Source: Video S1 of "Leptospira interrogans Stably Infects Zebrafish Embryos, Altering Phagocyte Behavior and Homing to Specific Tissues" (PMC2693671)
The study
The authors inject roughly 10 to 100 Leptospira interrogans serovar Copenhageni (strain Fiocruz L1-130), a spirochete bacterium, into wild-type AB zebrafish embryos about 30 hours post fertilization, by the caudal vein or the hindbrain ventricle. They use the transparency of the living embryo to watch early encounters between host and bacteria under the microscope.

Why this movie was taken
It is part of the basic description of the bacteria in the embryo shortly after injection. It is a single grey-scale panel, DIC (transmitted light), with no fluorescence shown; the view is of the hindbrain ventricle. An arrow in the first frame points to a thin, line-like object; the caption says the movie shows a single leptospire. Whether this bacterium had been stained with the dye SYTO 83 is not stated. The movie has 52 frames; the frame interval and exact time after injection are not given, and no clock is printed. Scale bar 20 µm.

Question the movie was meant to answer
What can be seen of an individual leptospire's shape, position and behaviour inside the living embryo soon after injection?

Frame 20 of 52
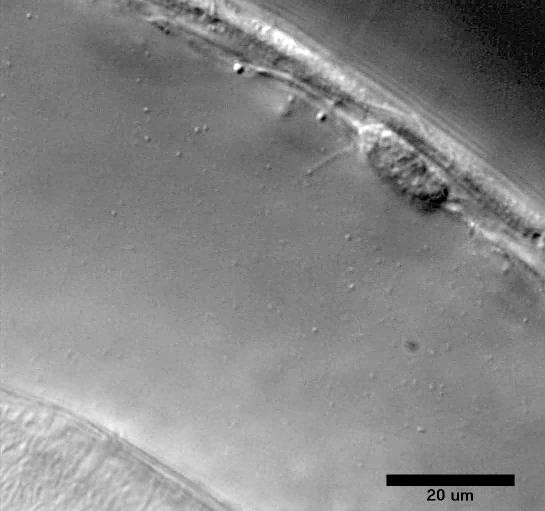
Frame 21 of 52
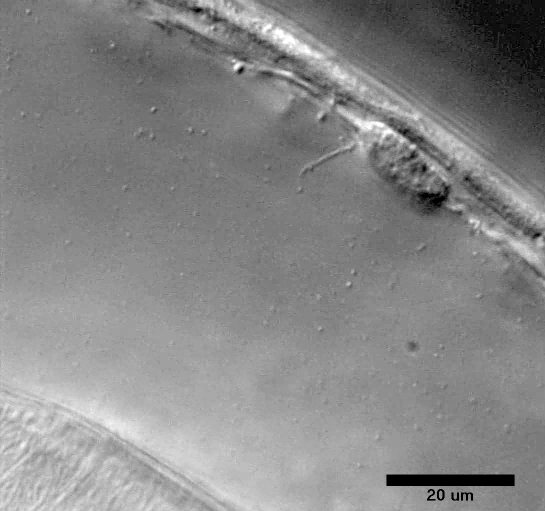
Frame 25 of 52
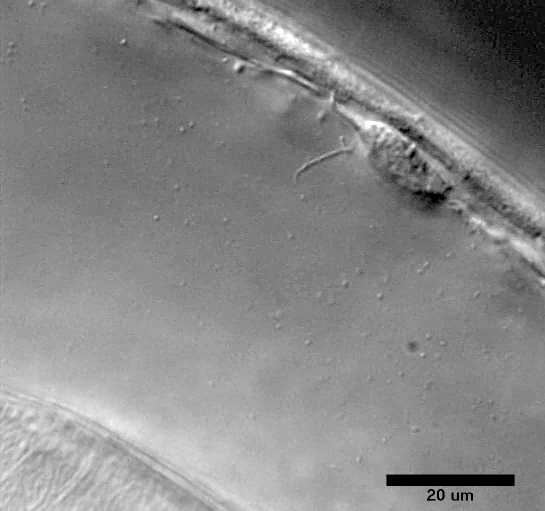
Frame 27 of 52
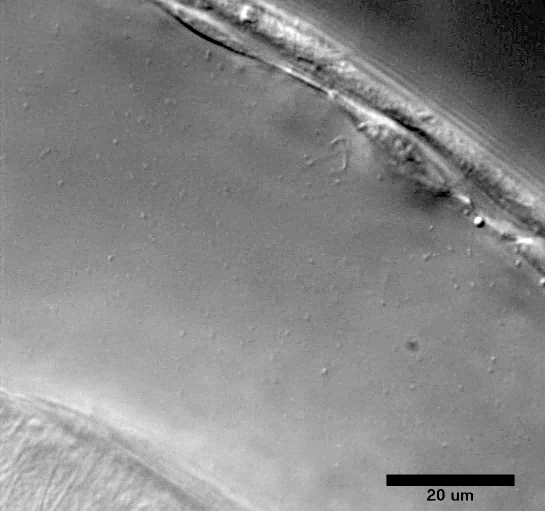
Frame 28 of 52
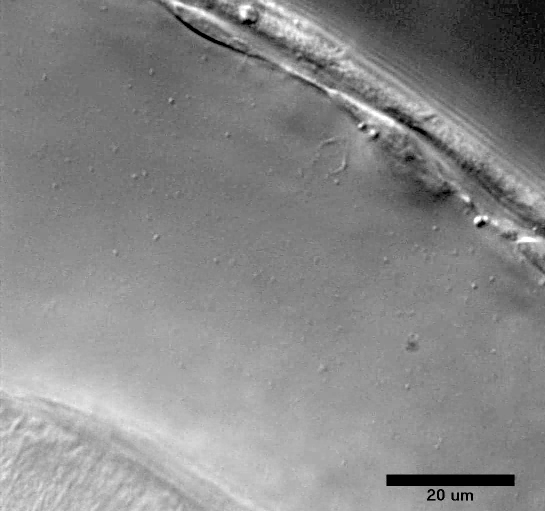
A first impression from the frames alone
Two full-length stretches of filament lie together where the caption describes a single leptospire. Seen: a short bar stands on the body at frame 25. My close viewing recorded a crossing strand together with the complete original body at frame 26. At frame 27 the bent strand is sharp, and at frame 28 it forms an open C of about 10 µm along its curve. The small spot at this place is present from the first frames, so the second stretch was probably there all along at another depth. Established: cultured L. interrogans average about 9.4 µm (PMC4820103). Inference: this is either two leptospires held together, or one cell of nearly 20 µm looped through depth, possibly one that has not finished dividing. With an inoculum of only about 10-100 bacteria, two cells resting at one spot by chance would be unlikely. That points to co-injection as a pair, recent division, or a shared sticky site.

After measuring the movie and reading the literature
A second thread beside the "single" bacterium
In one movie captioned as showing one Leptospira bacterium in a fish embryo's brain cavity, refocusing reveals a second thread of similar length crossing the first, so two bacteria (less likely one very long cell or a host thread) probably sat at that spot.

What cannot be settled comes first: the file has no z-stack, no label and no uninjected control, so neither the continuity nor the identity of the second thread can be tested. The evidence is one site in one movie; none of the four other movies shows a free leptospire.

The caption says a single leptospire. Through frame 25 the arrowed thread is a gently curved body about 10 µm long, its inner end close to a wall cell. In frame 26 the whole body is still there and a second strand crosses it, visible on both sides. In frame 27 the strand is a sharp C of about 9 µm beside a faint remnant of the body; in frame 28 it has two arms, 11.6 µm together if a faint gap is bridged. The complete body and strand thus share only 1 of 52 frames. Because that frame carries the claim, I tested whether it is a blend of its neighbours: it is not (fluid R2 0.07, against 0.77 for a frame that does match its neighbours). The remnant at frame 27 is weaker evidence.

The switch comes from focus: the body blurs as the strand sharpens. Pieces of the strand recur to frame 52, faintly in 29-37 and clearly in 38-52. A spot there from frame 1 suggests it was present earlier, but that is not measured.

Two ordinary leptospires is the best reading, about 60%. The lengths match the 9.4 µm mean of cultured cells, and the later arm that changes direction resembles the moving end of a held leptospire, which is inference. Against this, some later traces reach 13-14 µm and the crossing lies in the glare of the wall. One folded cell of about 20 µm remains possible (20%): such cells were about 1% of one culture, but a review checks µm typical. A host thread remains possible (17%): cilia occur here, although one measured cilium was only 4.75 µm.

The first reader's further step, from two cells to co-injection, division or a sticky site, is not supported: nothing tests attachment, and the number of bacteria in the ventricle is unknown.

The paper does not report the second thread, though Fig 1B shows its short bar unlabelled. That panel's stated scale would make the body about 27 µm; muscle striations of about 2 µm in Video S4 favour the movie's scale. Nearest known are joined and long leptospires in culture (PMC4820103). What is new is a likely correction to one caption.

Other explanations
(1) One cell of about 20 µm folded through depth, or an undivided pair (about 20%). For: the strand meets the body near its wall end; 13-14 µm traces at frames 42 and 50. Against: at frame 26 the body continues past the crossing and the strand lies on both sides, though a loop could do this; 1% of cultured wild-type cells were 15-30 µm, but a review gives about 20 µm for the genus, so length does not exclude it. (2) Host thread: cilium, cell process or fibre, for the second strand or both (about 17%). For: both lie beside a wall cell, and veil-cell cilia project into this ventricle. Against: a 2-dpf ventricle cilium was 4.75 µm. No uninjected control exists in the files. (3) Same cell rebending (about 2%): the whole body and the strand are together in frame 26. (4) Blend, codec, drift or speck (about 1%): tested in a check and rejected for frame 26.

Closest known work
Nearest: PMC4820103 (opened): cultured wild-type L. interrogans 9.4 µm with 1% at 15-30 µm; non-motile fliM mutants often stay attached in chains. Same: long or joined cells. Differs: culture, mutant. What is left as new is only one unlabelled example of a probable second cell in a living ventricle. PMC2693671 (opened): same movie, read as one leptospire. PMC8837006 (opened): about 20 µm cells; hook-hook and spiral-spiral cells rotate in place; no pairs in a host. PMC7419657 (opened): adhesion and crawling on kidney cells; no pairing. PMC9495466 (opened): ventricle cilium 4.75 µm; PMC6395062 (opened): veil-cell cilia; both bear on the host rival. PMC4899798 (search opening only): L. santarosai and LipL32 in zebrafish larvae, kidney injury. Searches for pairs, aggregates and division found nothing closer.

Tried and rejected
Same-cell rebending: rejected by frame 26. Frame blending: rejected for frame 26. Noise or specks: rejected by contrast and empty far fluid. Automatic spot tracking in frames 1-26 and column tracking under the arrow graphic in frames 1-12: unreliable, not used. The automatic S4 bar count failed; the bar was read by eye. Time averages for frames 29-37 and 38-52 do not show the strand well, because it moves. Focal depth cannot be put in micrometres: no z-step. A faint third streak at frames 30-31 is unassigned: defocused body, swinging arm, or another thread.

